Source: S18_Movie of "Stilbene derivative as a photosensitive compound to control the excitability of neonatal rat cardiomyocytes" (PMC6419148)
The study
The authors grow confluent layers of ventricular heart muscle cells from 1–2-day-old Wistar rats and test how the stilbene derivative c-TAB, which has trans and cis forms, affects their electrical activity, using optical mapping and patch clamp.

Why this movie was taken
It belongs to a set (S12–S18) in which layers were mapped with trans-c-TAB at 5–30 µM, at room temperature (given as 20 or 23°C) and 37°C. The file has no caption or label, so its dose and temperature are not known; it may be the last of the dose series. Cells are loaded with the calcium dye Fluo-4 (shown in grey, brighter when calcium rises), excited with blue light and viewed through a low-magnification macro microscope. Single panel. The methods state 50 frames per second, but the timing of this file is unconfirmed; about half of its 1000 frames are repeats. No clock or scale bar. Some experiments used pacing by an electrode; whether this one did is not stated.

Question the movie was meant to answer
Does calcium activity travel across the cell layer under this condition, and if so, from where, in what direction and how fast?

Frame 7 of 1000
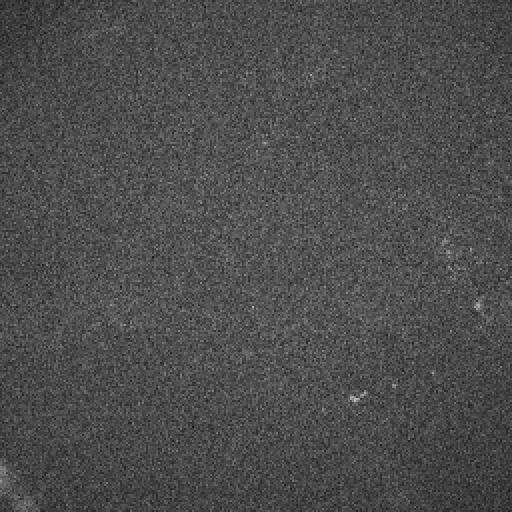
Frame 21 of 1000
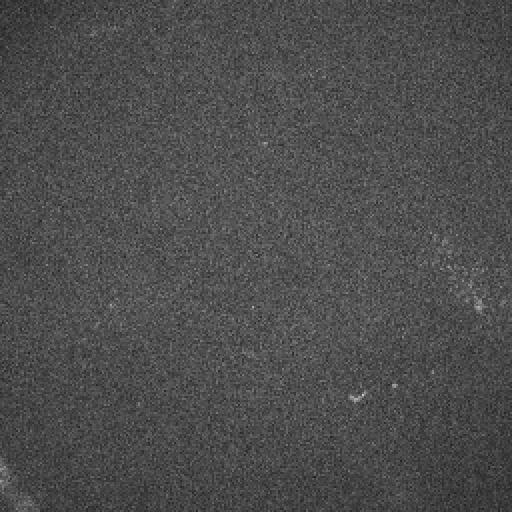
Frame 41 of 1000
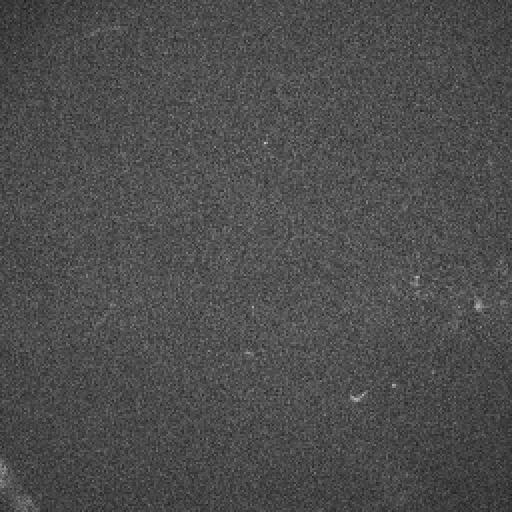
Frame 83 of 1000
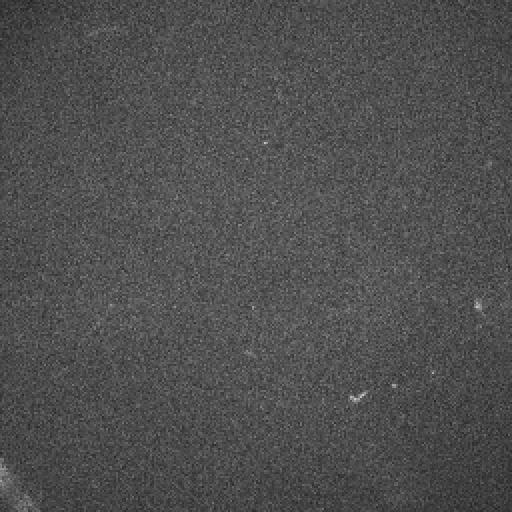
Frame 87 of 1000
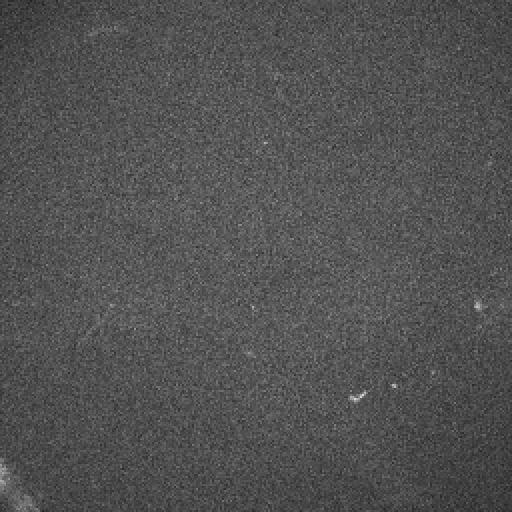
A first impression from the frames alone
Two episodes about 18 s apart replay the same cells in nearly the same order. In the close-ups, the speckled cluster at frame 7 lies where the cluster at frames 913-915 lies. The compact interior cluster at frames 41-58 reappears at the same place at frames 939-941, and the small specks just past the bright spot at frame 29 return at frame 939. The notes describe both episodes but do not say they follow one template. A repeated path argues against random store release. It points to a fixed substrate: a strand of more excitable, better-coupled or more heavily dye-loaded cells. The spacing of roughly 900-906 frames (about 18 s at the unconfirmed 50 frames per second) is near four of the corner's roughly 4.4 s cycles, so one-in-four capture is possible, but two episodes cannot establish a ratio.

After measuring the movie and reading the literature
Drugged heart layer's calcium waves retrace one route
In one rat heart-cell layer, at the drug dose where the paper plots zero conduction, two slow calcium waves about 900 frames apart entered the same patch, lit the same cells in nearly the same order and mostly died at the same side; three waves at a lower dose took the same route, but another part of the layer did not repeat so exactly.

First, what cannot be tested here: why the route exists. That needs staining, drug mapping or pacing from several sites. There is one layer and, in this movie, two episodes.

The observation holds. Two of two large calcium episodes beside the bright spot replay the same cells in nearly the same order. Frames of the first match frames of the second along one moving diagonal, at zero spatial shift. In 31 cells chosen from other movies, activation order agrees at rho 0.96 with a 904-frame lag. It stays at 0.83-0.87 after removing front direction, front curvature and each cell's own timing in the 10 uM movie. The footage is not looped.

The interpretation needs splitting. The five other movies opened show the same layer. At control and 10 uM, regular waves cover this patch and light the same specks. The specks are therefore the cells that respond most visibly, and 'same cells' alone is no evidence for a special strand. In S14 the order is reversed, so order is not built into the cells.

What remains is a repeated route. S16's three of three timed episodes follow it (rho 0.92). On the left only 4 and 2 of 15 specks light in S18, against 48 and 55 of 65 inside, although those 15 light at 10 uM nearly as brightly. That is functional block on a preferred side, but leaky: 0-6 of 15 across nine large episodes. Episode 2's front moves at 1.66 px/frame against 6.45 in control; episode 1 fits 2.39. Slow conduction fits; random store release does not.

Other results narrow this. Three of four S15 episodes share only the broad direction. In the top of this same movie one pair of episodes repeats closely and the next does not (plane-removed 0.82, then -0.21). So replay is not a general rule, and a shared entry point, without any special corridor, could be enough.

One-in-four capture is not established: 904 frames is 3.96 corner cycles, but it is one interval, and the spacing in S15 and S16 is irregular.

The supplement labels this file 30 uM at 37 C, where Figure 5A plots zero and the text claims complete suppression. Local propagation is visible. However, S17 at 25 uM lights only 17 of 160 specks against 83 here, so a labelling or recovery problem is possible.

Conducting paths near block are known in such layers (PMC6438583). This is a new case of a known kind, and the mismatch with the plotted zero may matter more than the replay.

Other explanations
1. Random, independent store release: rejected (<3%). Rho 0.96 in 31 specks; moving front; quiet window nearly empty.
2. Bright specks in a front that covers all cells: right for speck POSITIONS, wrong for extent (about 10% as full account). 23 of 81 specks stay dark in both episodes; all 23 dark in episode 2 light in S14; left-side specks are nearly as bright.
3. Same entry point and direction, no special tissue corridor: about 40%, not excluded. For: S15 and top-region fronts with other entries change fine order. Against: order survives removal of a quadratic surface (0.83), and every large episode mostly spares the left side. A pacing test would decide.
4. Speck-specific rise time making the order look repeated: <10%. Controlled by S14 timing, rho 0.86-0.87.
5. Looped footage: rejected (noise r 0.03, extra front).
6. One-in-four capture: cannot tell. Corner peaks 127, 361, 579, 811 (mean interval 228) make 904 frames = 3.96 cycles, but there is 1 interval only. S16 intervals 399 and 214, S15 245, about 100 and 370, and upper-edge intervals 380 and 276 give no fixed ratio.
7. File mislabelled or recovering from drug: about 25%. S17 (25 uM) lights 17 of 160 specks, S18 (30 uM) 83 in episode 2, the reverse of a rising dose; the field also moved between them.

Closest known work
Nearest: PMC6438583 (opened, passages), same institute. Fluo-4 mapping of neonatal rat layers near the percolation threshold shows narrow conducting paths, blocks and branching myocyte networks. Same: sparse conducting paths in the same cell system. Differs: cause is added fibroblasts, no excitability blocker; the passages I read do not compare separate episodes along one path. Left as new: the repeat of order across episodes and two doses in one layer under c-TAB.
PMC6062105 (opened, passages): TTX in patterned Ex293 monolayers slows conduction and gives irregular meandering waves or failure. Same: low excitability exposes structure. Differs: engineered line, no replay.
PMC4452796 (opened, passages): spontaneous neonatal rat layers reuse one to a few activation sites. Differs: no blocker or stopping edge.
Not opened: PMC13441843 (simulation, intermittent inactive cells) and PMC4807758 (AzoTAB), abstracts only.

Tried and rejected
Looped or duplicate frames: no near-identical successive kept frames, no shared noise. Spatial-shift null: peak at zero shift. Speck kinetics and curved fronts as cause of the match: controlled, match stays. General replay across S18: NOT supported in the top region (T2->T3 plane-removed -0.21). A sharp fixed dead end: narrowed to a preferred, leaky side. Threshold speed fits for S12 were unreliable (about 1 px/frame); replaced by phase fits. Automatic source-rhythm detection in S15-S17 missed visible events and is not used. First registration script gave no output, rerun as checks. S13 not opened (limit of five).

